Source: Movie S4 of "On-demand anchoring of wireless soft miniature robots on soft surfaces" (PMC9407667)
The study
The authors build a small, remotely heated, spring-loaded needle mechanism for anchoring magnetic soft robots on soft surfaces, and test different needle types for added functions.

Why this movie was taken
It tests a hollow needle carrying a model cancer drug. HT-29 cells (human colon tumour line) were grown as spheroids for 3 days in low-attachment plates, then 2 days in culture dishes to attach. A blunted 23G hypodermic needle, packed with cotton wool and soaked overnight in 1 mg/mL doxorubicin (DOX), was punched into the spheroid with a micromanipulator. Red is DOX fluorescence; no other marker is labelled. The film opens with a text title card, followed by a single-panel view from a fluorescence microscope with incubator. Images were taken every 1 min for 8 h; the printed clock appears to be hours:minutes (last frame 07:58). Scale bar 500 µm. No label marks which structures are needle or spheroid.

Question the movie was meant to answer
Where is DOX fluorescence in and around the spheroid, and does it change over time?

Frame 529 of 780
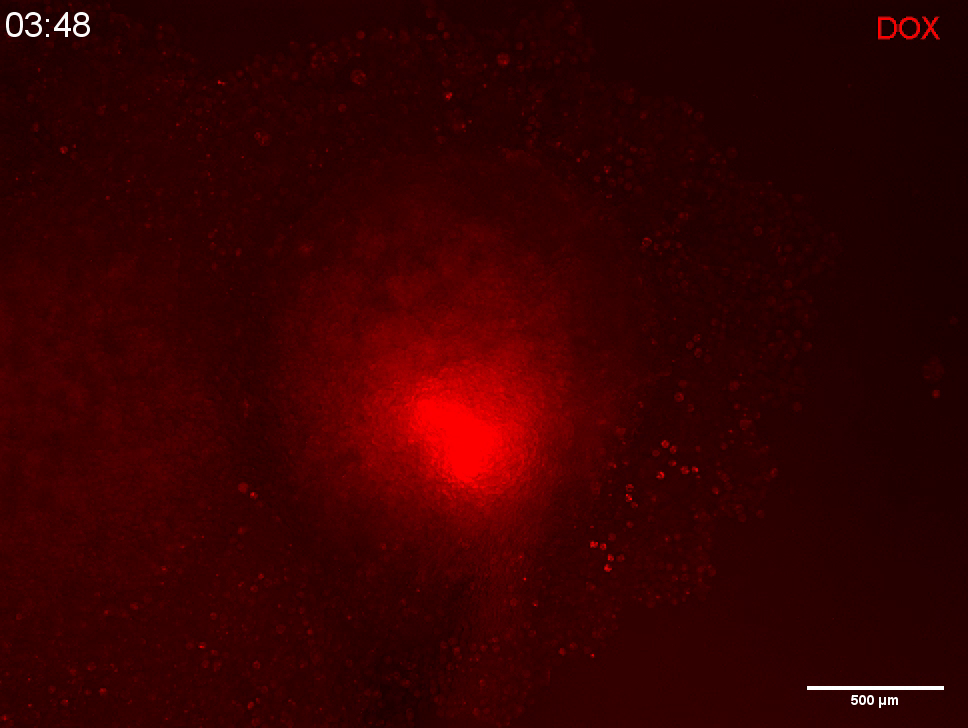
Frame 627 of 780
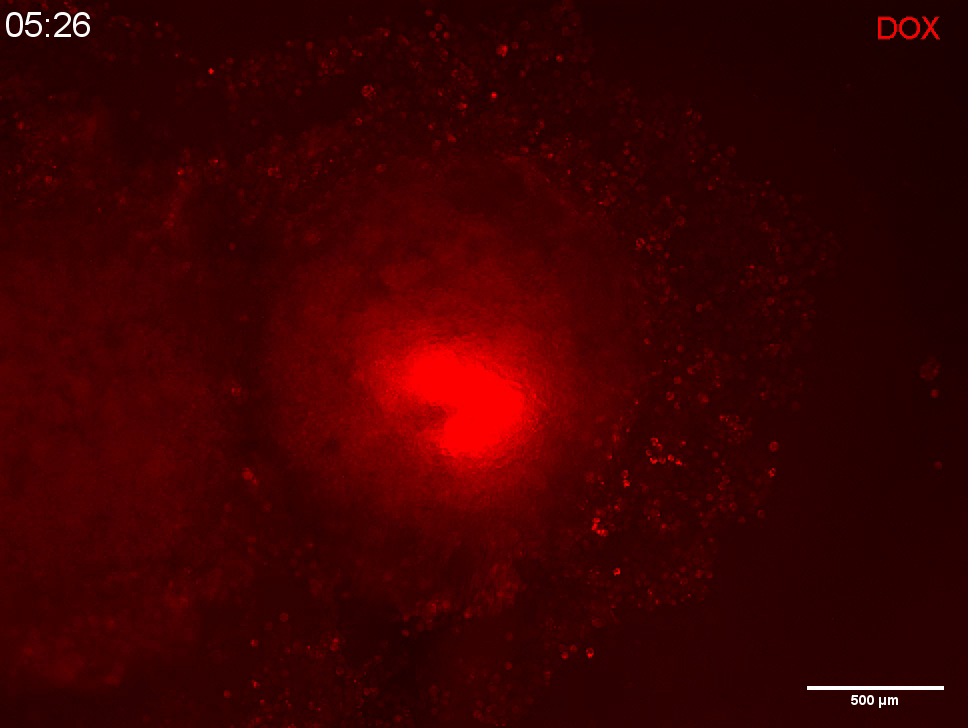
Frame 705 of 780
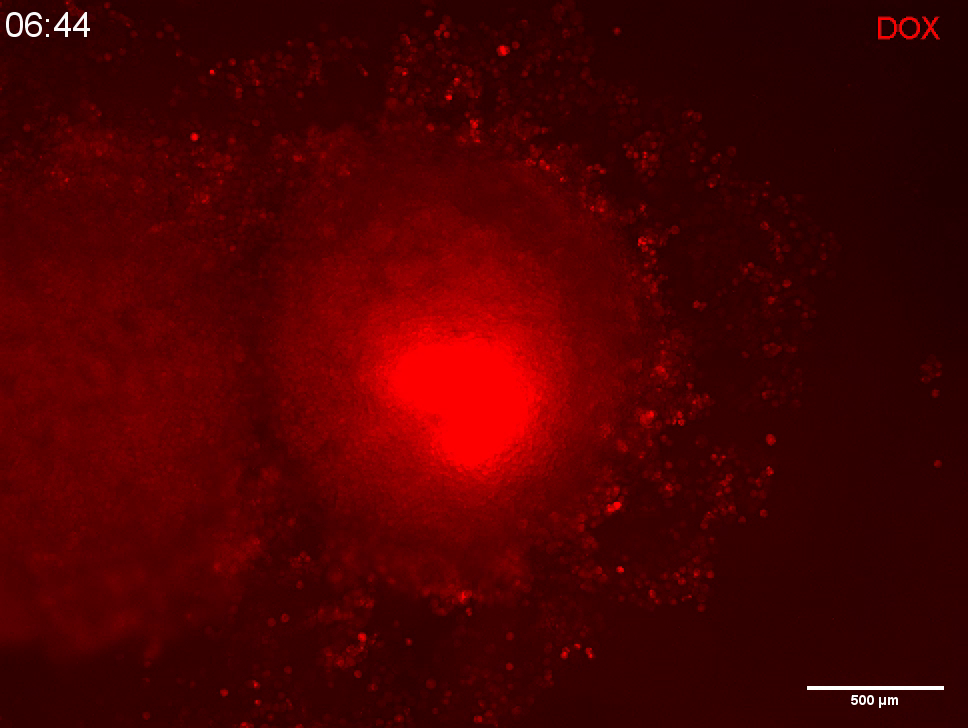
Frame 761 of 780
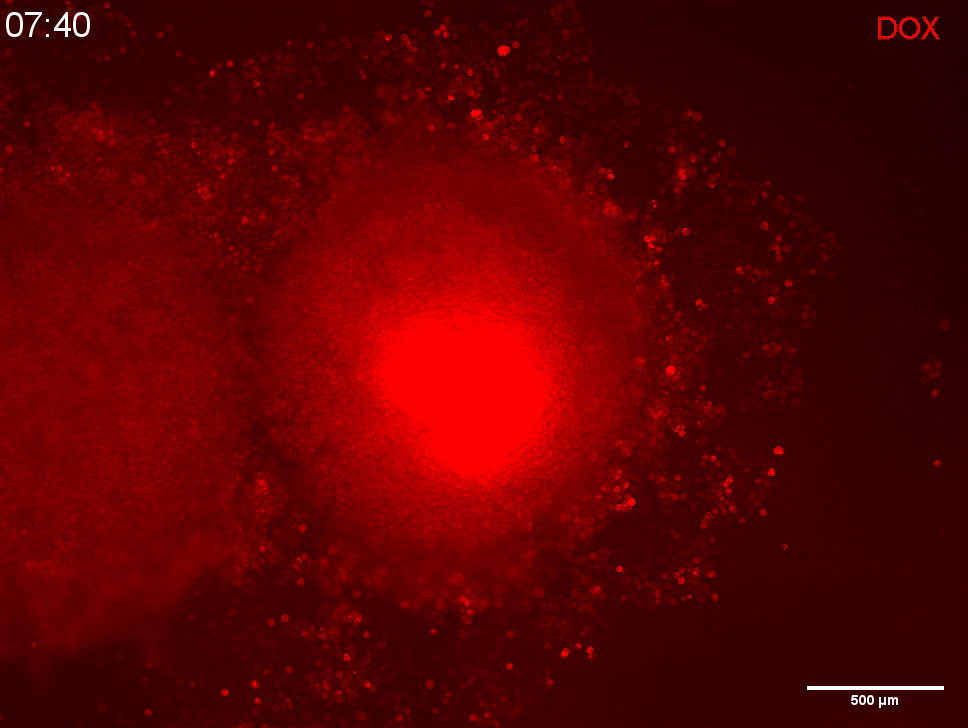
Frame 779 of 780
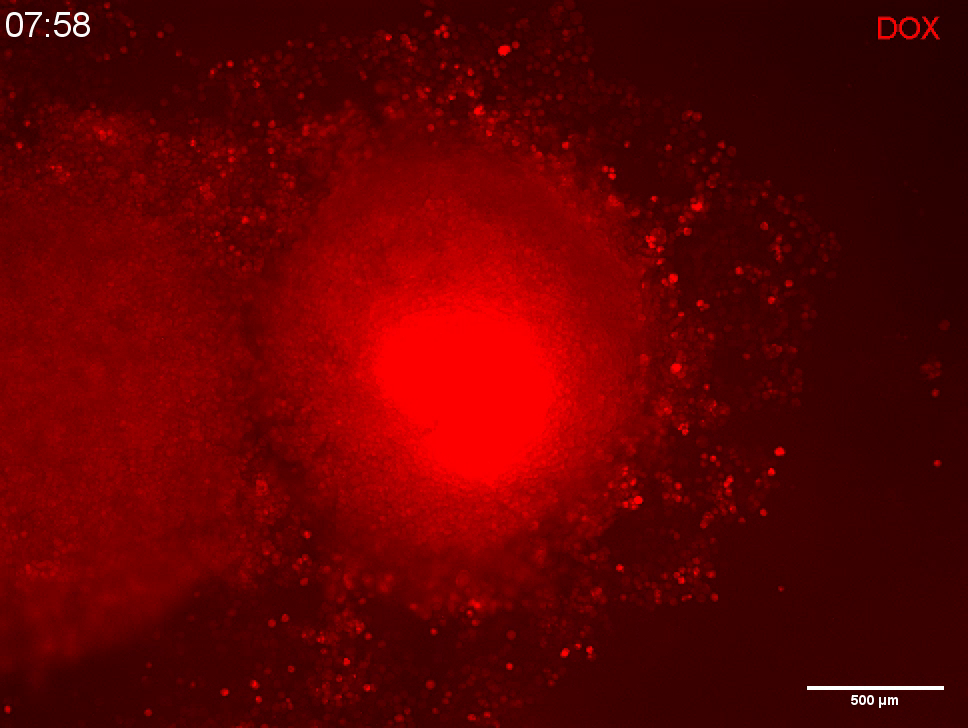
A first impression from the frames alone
Core tissue is carried deeper, then the sheet along the shaft tears and recoils within minutes. Frames: after hours of slow change, the source patch and adjoining core tissue shift about 80 µm deeper in half an hour, and near 05:18-05:26 the sheet by the shaft tears and its free edge recoils by tens of µm while margin cells stay sharp and in place. Inference: this resembles release of stored tension after an adhesion threshold is crossed, so the tumour, the needle and the dish acted as one loaded mechanical system. It matters for anchoring because the tissue around an implanted needle rearranged itself hours after insertion. Needle or manipulator movement could give the same result.

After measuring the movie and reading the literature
Tumour core shifts while surrounding cell sheets peel
About five hours after a drug-filled needle was pushed into one tumour spheroid, the tissue in front of its mouth moved steadily inward for about 25 minutes while cell sheets peeled off the dish in several places; needle creep is the likeliest but untested cause of the first movement.

The test that would settle the cause cannot be run. The needle is last seen in transmitted light at 00:30, and forward movement of a featureless shaft is invisible in the red channel. What follows is one event in one needled spheroid.

Both movements the first reader described are real. Tissue ahead of the needle mouth was still until frame 597 (04:56), then moved 86 µm in about 25 minutes and stopped, while cells at the right margin stayed within one pixel. The sheet along the shaft parted at 05:16-05:22, its edge stepping about 55 µm in four minutes.

The proposed link is weaker. A released spring should start fast and slow down; the core moved at a steady 3.4 µm per minute, and a ramp fits better than an exponential. It had covered about three quarters of its path before the shaft sheet parted. Early motion was greatest just ahead of the mouth, nearly absent behind it, and spreading, as if something pushed from the mouth. The bright patch moved close to the needle axis, and background brightness dipped during the ramp. I infer needle creep, at about 55%.

Several measurements go against that. The neighbour's sheets, not touched by the needle, sped up within minutes of the core's start. Tissue ahead and to the left did not move along the needle axis, and the right side moved little. The patch brightened before it moved, and a notch opened in it. Extrusion from the needle or true mechanical coupling remain possible.

The tearing was not special to the needle. Four of six sheet regions retracted, and only one lies along the shaft. The neighbour's upper-left sheet had begun to move by 04:24 and tore by about 04:58, at or before the core's start. Its lower sheet and the right inner sheet moved mainly after 05:22. Tension in those four sheets is likely; drug, light and culture conditions are untested as triggers.

The other three movies have no spheroids. Passages read in the paper and supplement do not mention the event. Fig. 5D straddles it and describes drug distribution; some of the apparent spread between its 4 h and 8 h panels is tissue displacement. Sheet retraction into an aggregate is known (PMC11285874). What remains is a single, unexplained coincidence of tissue shift and peeling.

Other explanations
A. Release of stored tension moves the core (the reader's account), about 25%. FOR: sheets tear and contract; upper-left tear and lower-left acceleration fall within minutes of core onset. AGAINST: the core had covered about three quarters of its path by frame 617, before the shaft sheet parted; ramp, not decay; diverging core field. The tests it needs (laser cut, myosin inhibition) were not done.

B. Swelling, bubble or extrusion of plug material from the lumen, about 15%. FOR: source-like field, patch brightening, shape change, notch. AGAINST: no bubble resolved; steady start and stop unexplained. Not separable from needle creep here.

C. Stage drift, focus step or display scaling, under 3%: fixed margin cells, no step in detail contrast. Relative sharpness did rise at frame 601; I attribute this to lower haze.

D. Glow changing shape without tissue motion, under 3%: tissue texture is tracked.

E. Trigger of sheet loss: doxorubicin damage, repeated light exposure, or medium/temperature change. Untested, not separable.

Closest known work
PMC11285874 (opened by search terms, not in full): adherent cell aggregates on micropatterns whose monolayer edge retracts, detaches, rises out of plane and flows back to the centre; it also cites dewetting of cellular monolayers. Same: aggregate plus spread sheet, edge retraction, lifting. Differs: cyclic, confined, no needle. Left as new: only the timing of a tissue shift at an implanted needle next to peeling sheets, seen once and with cause untested.
Search openings only, not opened: PMC10165398 (adhesion loss and rounding of single cells); PMC10216410 and PMC7555805 (doxorubicin on spheroids). PMC4050549 was not available. No paper found on late tissue shift at an implanted needle, in a search limited to open titles and abstracts.

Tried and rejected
Whole-field drift (margin fixed). Focus step (relative sharpness rose; absolute detail did not). Shaft shadow as needle marker: too noisy, blind to axial motion. Finding the needle rim in fluorescence: inconclusive. Optical flow in empty background is spurious. Floating clump track jumped, discarded. One script failed, one returned nothing; both replaced.

